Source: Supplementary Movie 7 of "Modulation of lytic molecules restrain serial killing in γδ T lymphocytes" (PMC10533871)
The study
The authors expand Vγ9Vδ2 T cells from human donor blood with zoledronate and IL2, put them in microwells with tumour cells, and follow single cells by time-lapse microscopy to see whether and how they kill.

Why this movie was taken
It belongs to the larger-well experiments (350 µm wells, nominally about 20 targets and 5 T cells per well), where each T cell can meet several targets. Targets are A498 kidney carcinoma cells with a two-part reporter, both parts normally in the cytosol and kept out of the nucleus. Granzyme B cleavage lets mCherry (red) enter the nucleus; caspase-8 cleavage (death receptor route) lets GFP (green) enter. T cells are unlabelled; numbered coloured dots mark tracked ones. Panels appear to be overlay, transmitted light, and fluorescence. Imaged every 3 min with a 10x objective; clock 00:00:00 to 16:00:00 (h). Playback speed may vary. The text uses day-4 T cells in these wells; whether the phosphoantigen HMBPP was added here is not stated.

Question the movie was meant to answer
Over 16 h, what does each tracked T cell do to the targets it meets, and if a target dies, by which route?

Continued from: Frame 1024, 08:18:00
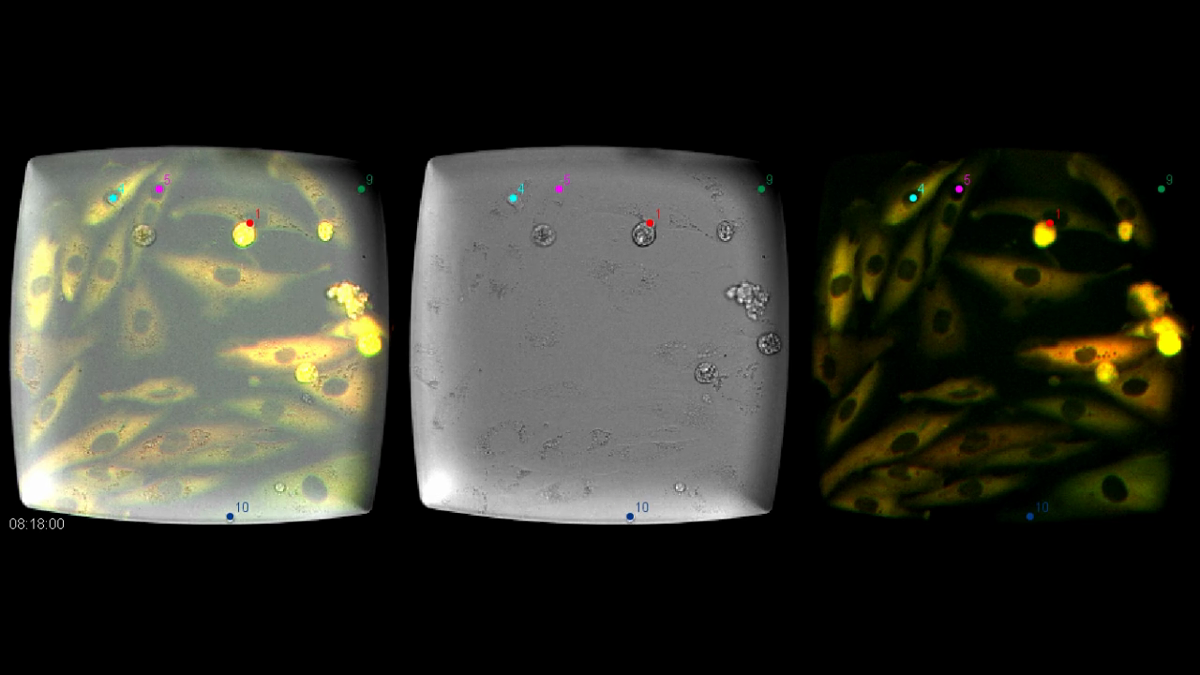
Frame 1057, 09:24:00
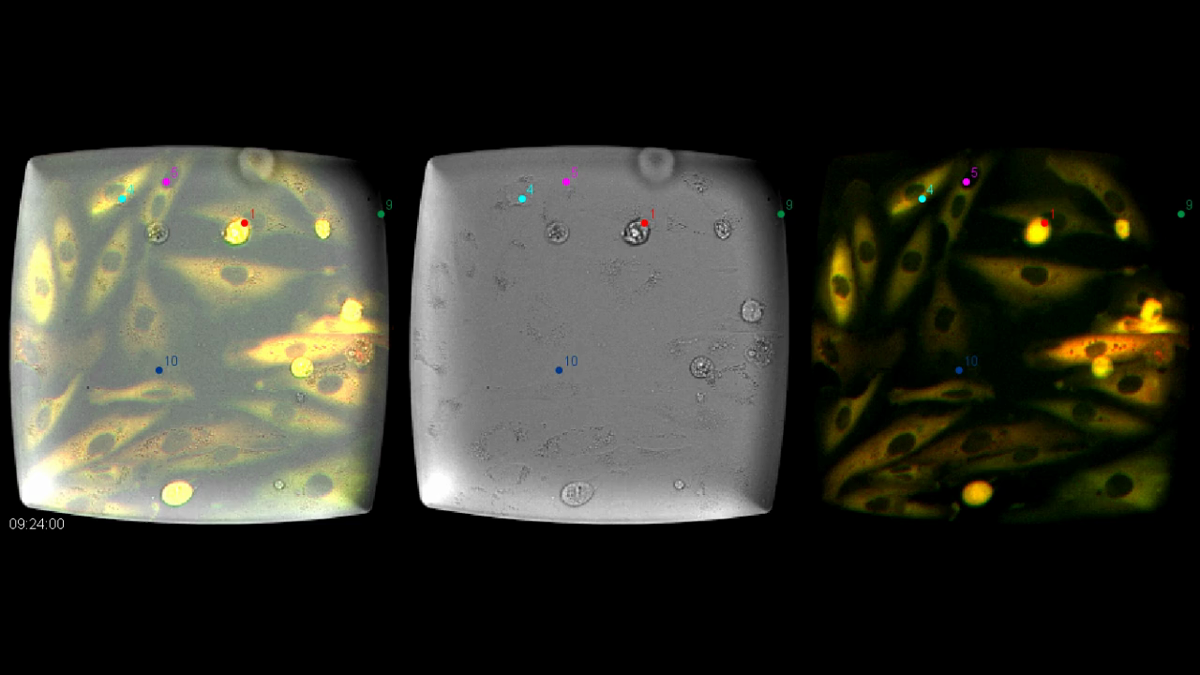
F is leaving mitosis. Its bleb cluster resolves between 08:18 and 08:42, and a thin, dim sheet with a dark nucleus spreads beside a compact, reporter-filled body. Vigorous blebbing at mitotic exit, followed by respreading with the reporter again shut out of the nucleus, fits one daughter flattening first; the compact body could be a sister slow to spread, or one that died.

C's corpse, against the wall next to F, loses its soluble reporter abruptly between 08:36 and 08:42, leaving a ghost with mCherry specks that may be aggregated or lysosomal. Its membrane thus probably held for nearly eight hours, against about three in B's corpse.

A target at the lower wall enters mitosis: its nucleus is dark at 08:48, but at 08:54 both reporters fill it equally while the cell is still spread, and it is a smooth oval by about 09:12. T cell 10 had been nearby but left by 09:00 to cross the well, and equal entry argues against a granzyme B hit from it. Spread targets near T cells 4 and 5 keep dark nuclei, and 1 still holds E five hours after collapse.

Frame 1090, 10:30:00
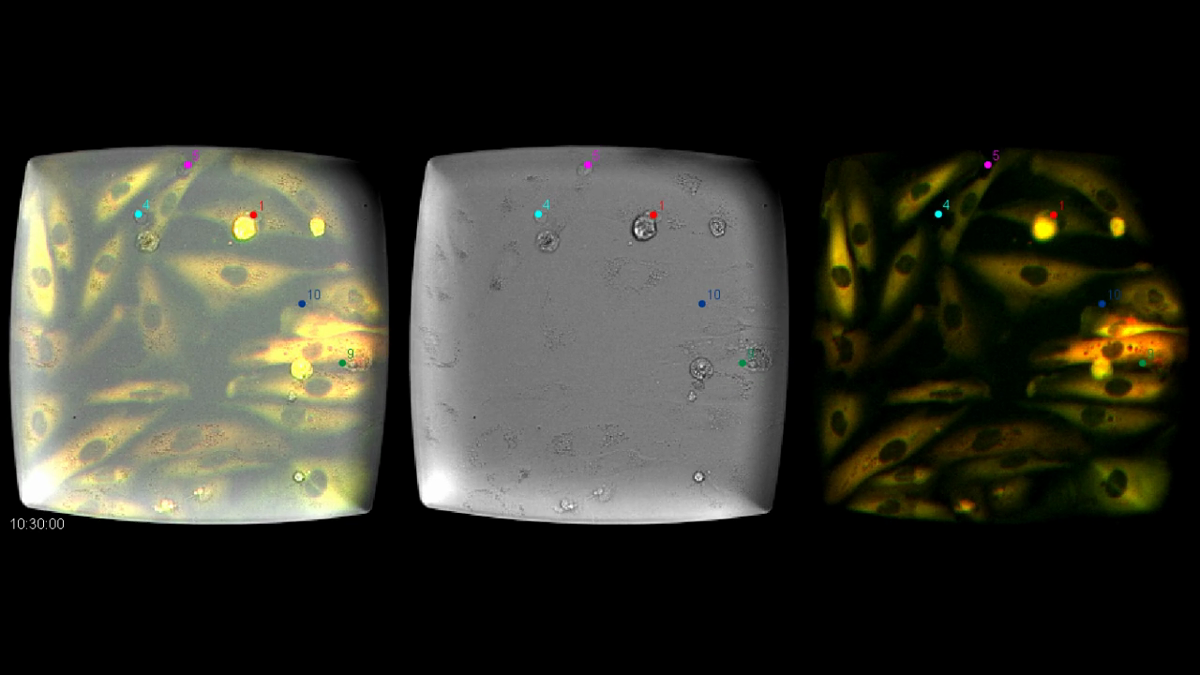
Target proliferation now explains both recent rounding events. The lower-wall target pinches into two equal bodies between 09:30 and 09:36; these separate by 09:54, then flatten, leaving small bright remnants by 10:30. This is cytokinesis followed by spreading, so T cell 10's earlier visit probably did no harm. F's compact body also flattens between 09:36 and 09:48 into a sheet with a dark nucleus, so it was a daughter slow to spread, and F's division is confirmed.

T cells 9 and 10 keep patrolling: 10 covers more than 150 µm in 12 min, while 9 passes E's corpse and a bright target, then reaches C's ghost by the wall. No new nuclear entry is clear; the bright target's dim nuclear signal barely changes around 9's visit and may be out-of-focus cytosol. T cell 4 is back near B's ghost, 5 stays at the upper wall, and 1 holds E six hours after collapse. Renewed division without new killing lets the target population recover.

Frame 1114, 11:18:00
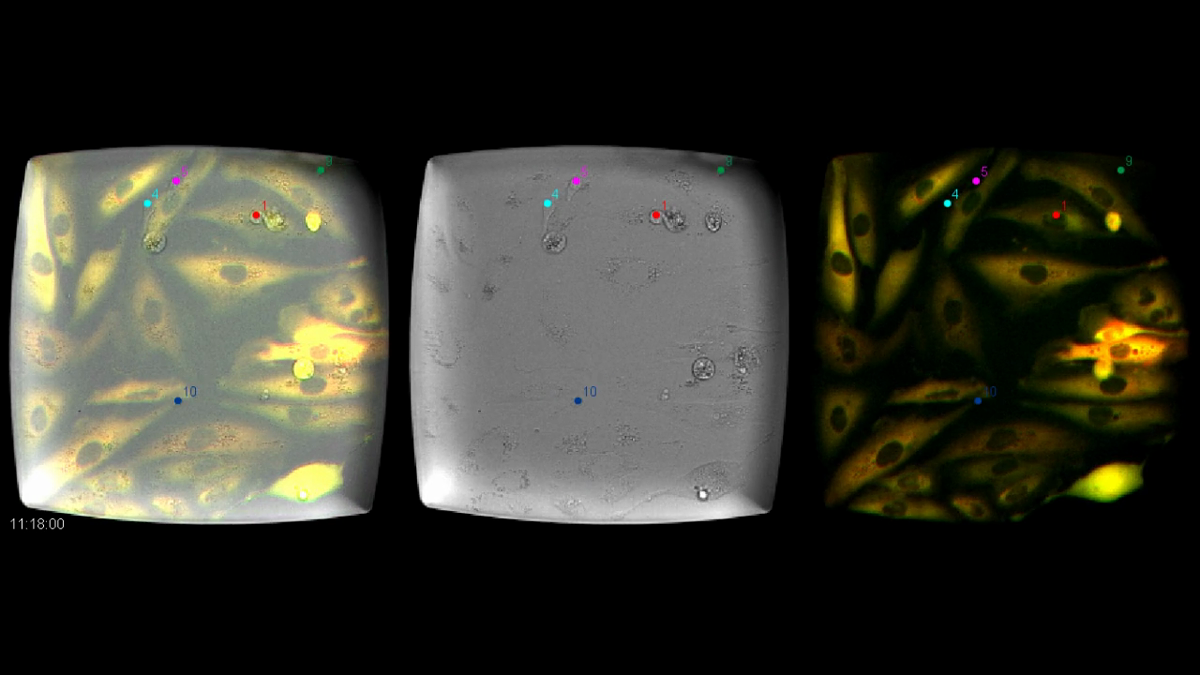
E's corpse now reaches secondary lysis, almost seven hours after the death receptor attack collapsed it. The compact ball swells into a larger, smoother sphere from 10:48 to 11:06 as its reporter dims, then by 11:12 it has lost most soluble reporter and shrunk to an irregular granular ghost. Failing ion pumps probably let water in until the membrane burst. Such a ghost is therefore a late stage of both routes here, with timing varying by cell. T cell 1 still sits against it, so its attachment outlasts even rupture.

A lower corner target, G, is probably entering mitosis. Its nucleus is dark at 11:00, but at 11:06, while the cell is still spread, both reporters fill it equally, as at nuclear envelope breakdown; by 11:18 it is a compact spindle with thin tethers. The small round body lying on it is not a new attacker: it is the inert remnant of T cell 3, which has drifted there since about 03:24. T cell 10 skirted G around 10:48, but the equal entry gives no sign of a granzyme B hit. T cells 4 and 5 converge on the narrow target by B's ghost, leaving no clear nuclear entry, while 9 patrols the wall.

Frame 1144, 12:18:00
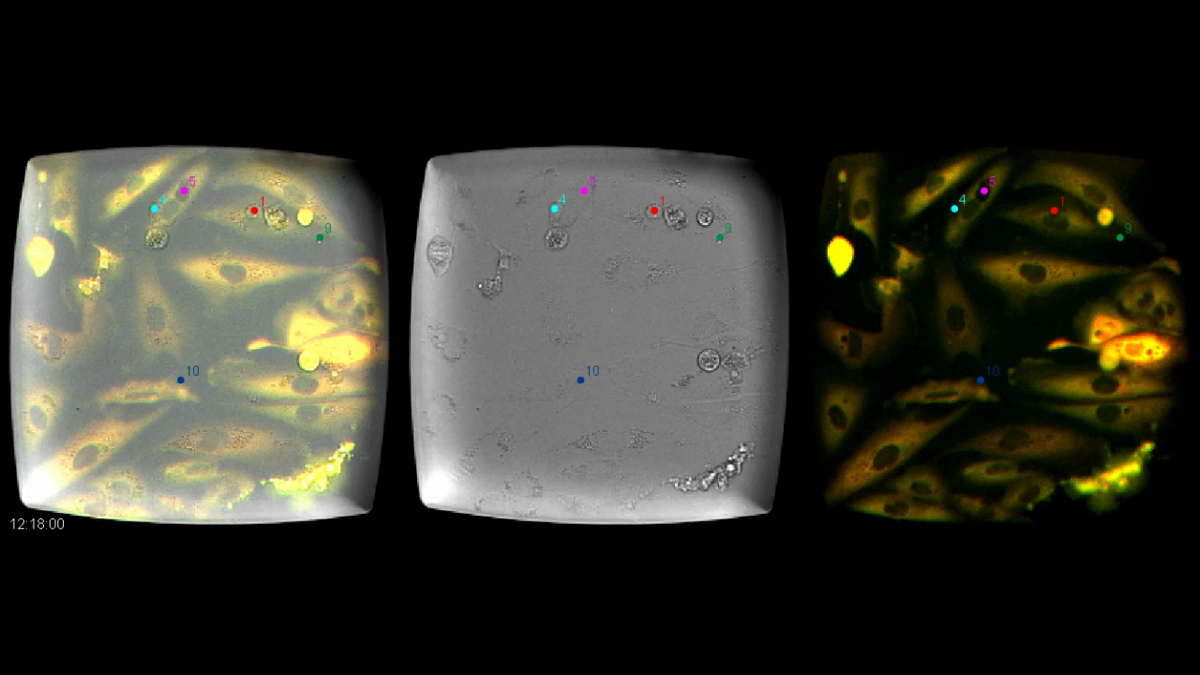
Target division dominates this hour, with three cells in mitosis and no selective nuclear mCherry or GFP entry in any spread target. G stays a smooth oval through 11:48, with a band across it in transmitted light that is probably its metaphase plate. It lengthens by 12:00 and blebs vigorously by 12:06, as expected when anaphase and cytokinesis strain the cortex, although daughters are not yet distinct.

A spindle-shaped neighbour of the left-wall target rounds by 11:24 to 11:30 and shows a similar band, then becomes two joined, blebbing bodies by 12:00 that flatten unevenly by 12:18. The wall target itself follows: its nucleus is dark at 11:54, both reporters fill it equally at 12:00, and it then draws in, leaving thin retraction fibres and showing a central band. No tracked T cell sits on these last two as they round.

T cells 9 and 10 keep patrolling, 4 and 5 meet on the narrow target without marking its nucleus, and 1 remains at E's ghost. Because each mitosis lets both reporters into the nucleus, only an unequal shift would report an attack.

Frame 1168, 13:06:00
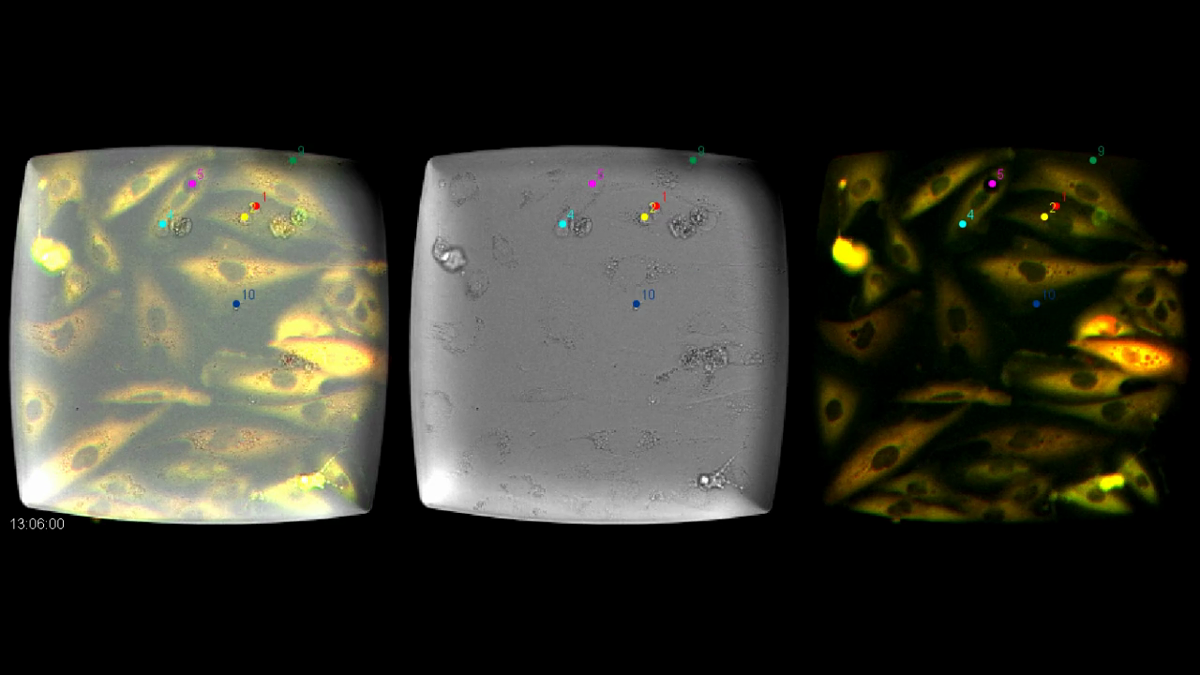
G's division is now confirmed: two daughters with dark nuclei spread on either side of a bright remnant by 12:36, so G was not hit. The spindle-shaped neighbour's two bodies also flatten. The left-wall target stays round through 12:54, then turns lumpy and blebbed by 13:06, probably at anaphase or cytokinesis.

Two old granzyme B corpses meanwhile reach secondary lysis. D's loses its soluble reporter between 12:18 and 12:24, over eleven hours after collapse. A's, the ball beside E's ghost, empties between 12:54 and 13:00, leaving a faint rim, more than twelve hours after collapse. Collapse is fast in all of them, but rupture seems to follow each corpse's own slow clock.

T cell 1 almost certainly divides beside E's ghost: it is a single enlarged, rounded cell through 12:42, and by 12:48 two smaller cells, 1 and 2, lie in its place. IL2-expanded cells proliferate, and a caspase-8 killer has evidently kept that capacity. T cells 9 and 10 patrol, and no clear new nuclear entry follows; the small bright target's mCherry-rich patch is unreadable against its packed cytosol.

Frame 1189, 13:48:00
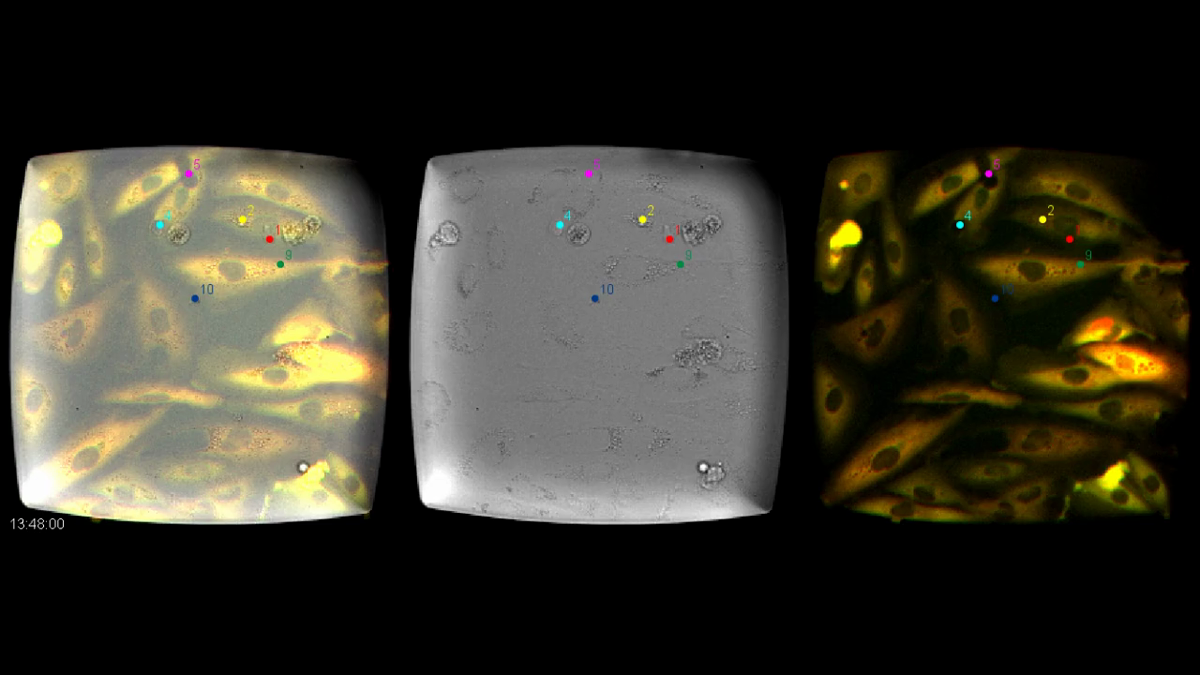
The left-wall target completes its division while the T cells add no clear hit. Its lumpy body stretches into uneven lobes by 13:12 to 13:18, then resolves by 13:30 into a compact, reporter-packed body with a thin sheet spreading beneath it, which is still there at 13:48. This repeats F's sequence, so the sheet is probably one daughter flattening ahead of a slower sister. Neither nucleus is readable enough to prove that both survive.

T cells 4 and 5 occupy opposite ends of the narrow target, each displacing its cytosol into a dark pocket, yet its nucleus stays dark. By 13:48, 5 has shifted toward the target's upper tip and a neighbour. T cell 1's earlier pocket in E preceded clear nuclear GFP by about two hours, so absence of signal here does not rule out slow signalling.

T cells 1 and 2 separate to roughly 30 µm, 1 staying near E's ghost, as daughters do once they resume crawling. T cell 10 lingers at a lower target from about 13:30 to 13:42 and leaves it unmarked; 9 also keeps roaming.

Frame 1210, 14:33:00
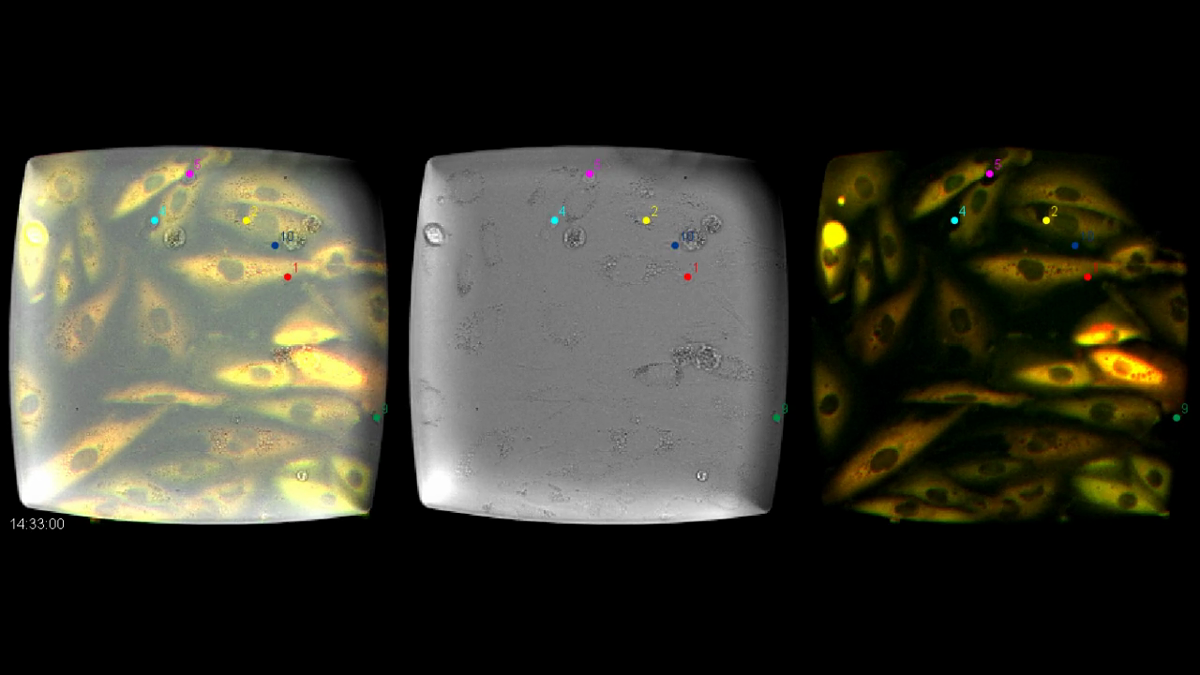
G's daughters complete their spreading, while the T cells make new contacts without a clear hit. The bright, thick remnant between them shrinks from 13:54 to 14:06 and flattens by about 14:27 into a third, dim sheet between the two nucleated daughters. No dark nucleus is readable in it, so it may be cytoplasm pinched off without a nucleus during the ragged cytokinesis, or a small cell whose nucleus is hidden; either way it was living material, not debris. The left-wall target's compact body smooths into a ball beside its sister, whose dark nucleus is now readable. It has stayed compact for about an hour, as F's slower daughter did, so delay or death remains possible.

T cell 1 leaves E's ghost for the large target below, returns near the ghost around 14:06, then settles on that target, whose nucleus stays dark. Its attachment to E was thus reversible. T cell 10 pauses beside 2 from 14:00 to 14:21, then reaches E's ghost. T cell 9 touches the small bright target at 14:06; the mCherry-rich patch is now seen beside a darker nucleus, favouring reporter accumulation, perhaps lysosomal, over a granzyme B hit.

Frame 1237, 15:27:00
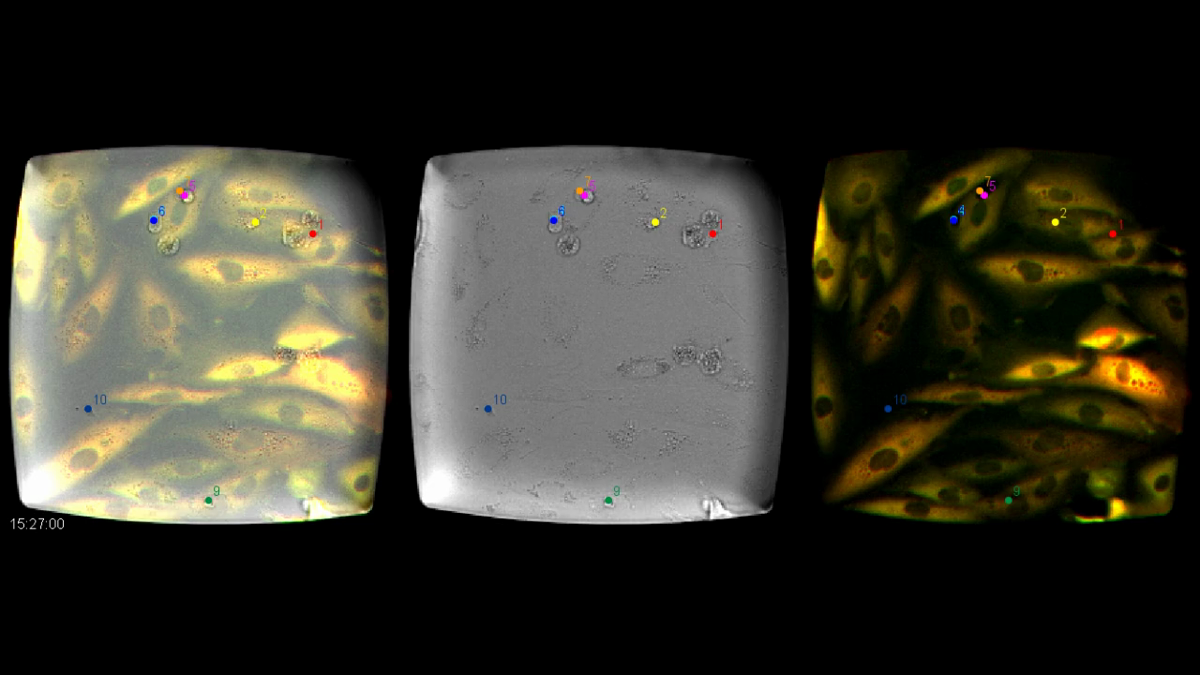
T cells 4 and 5 are dividing again, about 12 h after they separated as probable sisters, a plausible cycle for IL2-expanded lymphocytes. Each rounds by 15:09 on or beside the narrow target; a second tracked cell, 7, appears on 5 by 15:15 to 15:21, and 6 at 4's position by 15:27. The narrow target keeps a dark nucleus, so long contact has still left no protease mark.

T cell 9 visits the lower corner at 14:45 to 14:51 and leaves by 14:57. G's lower daughter there draws in along the wall and is a bright, ragged body by 15:21. Its nucleus was still dark at 15:03, though deformed, so neither a selective reporter entry nor the equal filling of mitosis preceded the retraction. A second mitosis only three hours after its birth is also unlikely. Mechanical retraction or repositioning is the likeliest reading; a hit after 15:09 cannot be excluded, since packed cytosol then hides the nucleus.

The left-wall ball flattens into a sheet by 15:09 to 15:27, so it was a slow-spreading daughter, not dying. T cell 1 sits beside the large target's still-dark nucleus, then returns to E's ghost, while 10 sweeps the well.

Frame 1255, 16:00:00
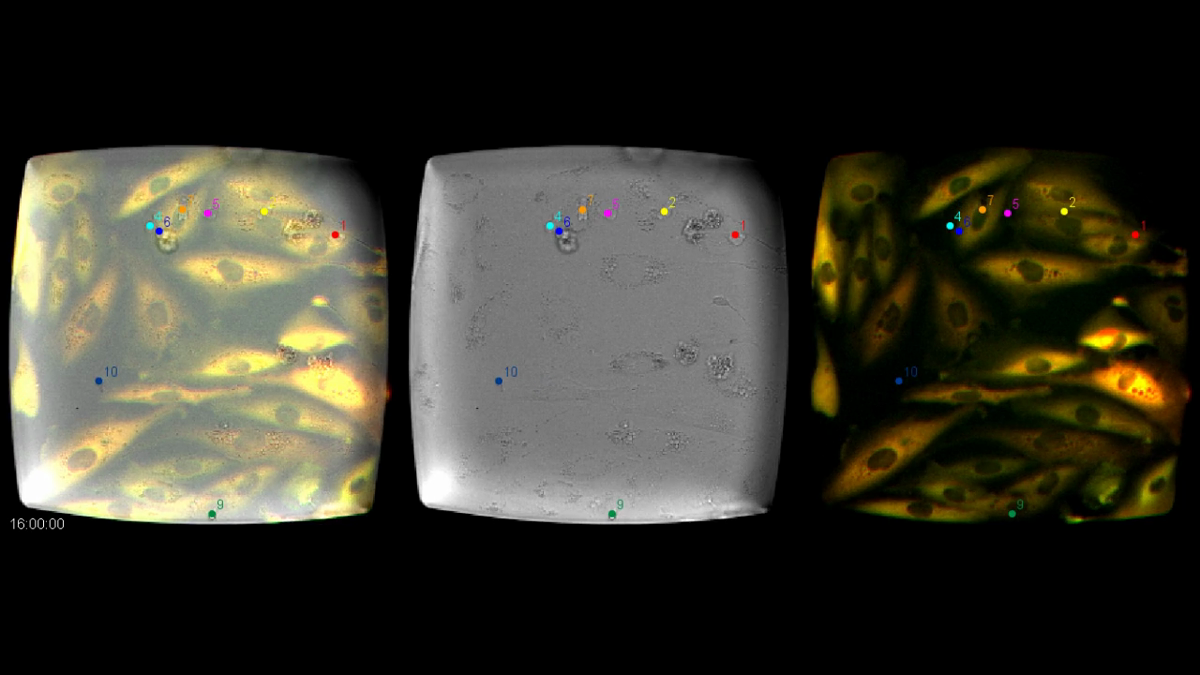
The contracted corner target respreads rather than dying or dividing. Its compact body thins from 15:33 and by 15:51 lies as a broad sheet along the corner beside its sister, whose dark nucleus was there all along. It leaves no round corpse, blebs or pair of daughters, so retraction and repositioning along the wall fit best and a granzyme B hit after T cell 9's visit now looks unlikely; its own nucleus is not readable.

T cells 4 and 6 come apart by 15:33, as do 5 and 7, and each then moves separately, completing two divisions. T cell 5 leaves for the large neighbour, 7 stays on the narrow target, and 4 and 6 gather by B's ghost. The narrow target's nucleus remains dark. T cell 1 shuttles between the wall and E's ghost, and 10 makes a brief excursion inward.

Over 16 h, granzyme B marked A to D early, with T cell 8 the likely killer of C and D before it died, while T cell 1 probably killed E through caspase-8. Most other contacts left no clear mark as targets and surviving T cells multiplied, so activation, perhaps more than access, limited killing.

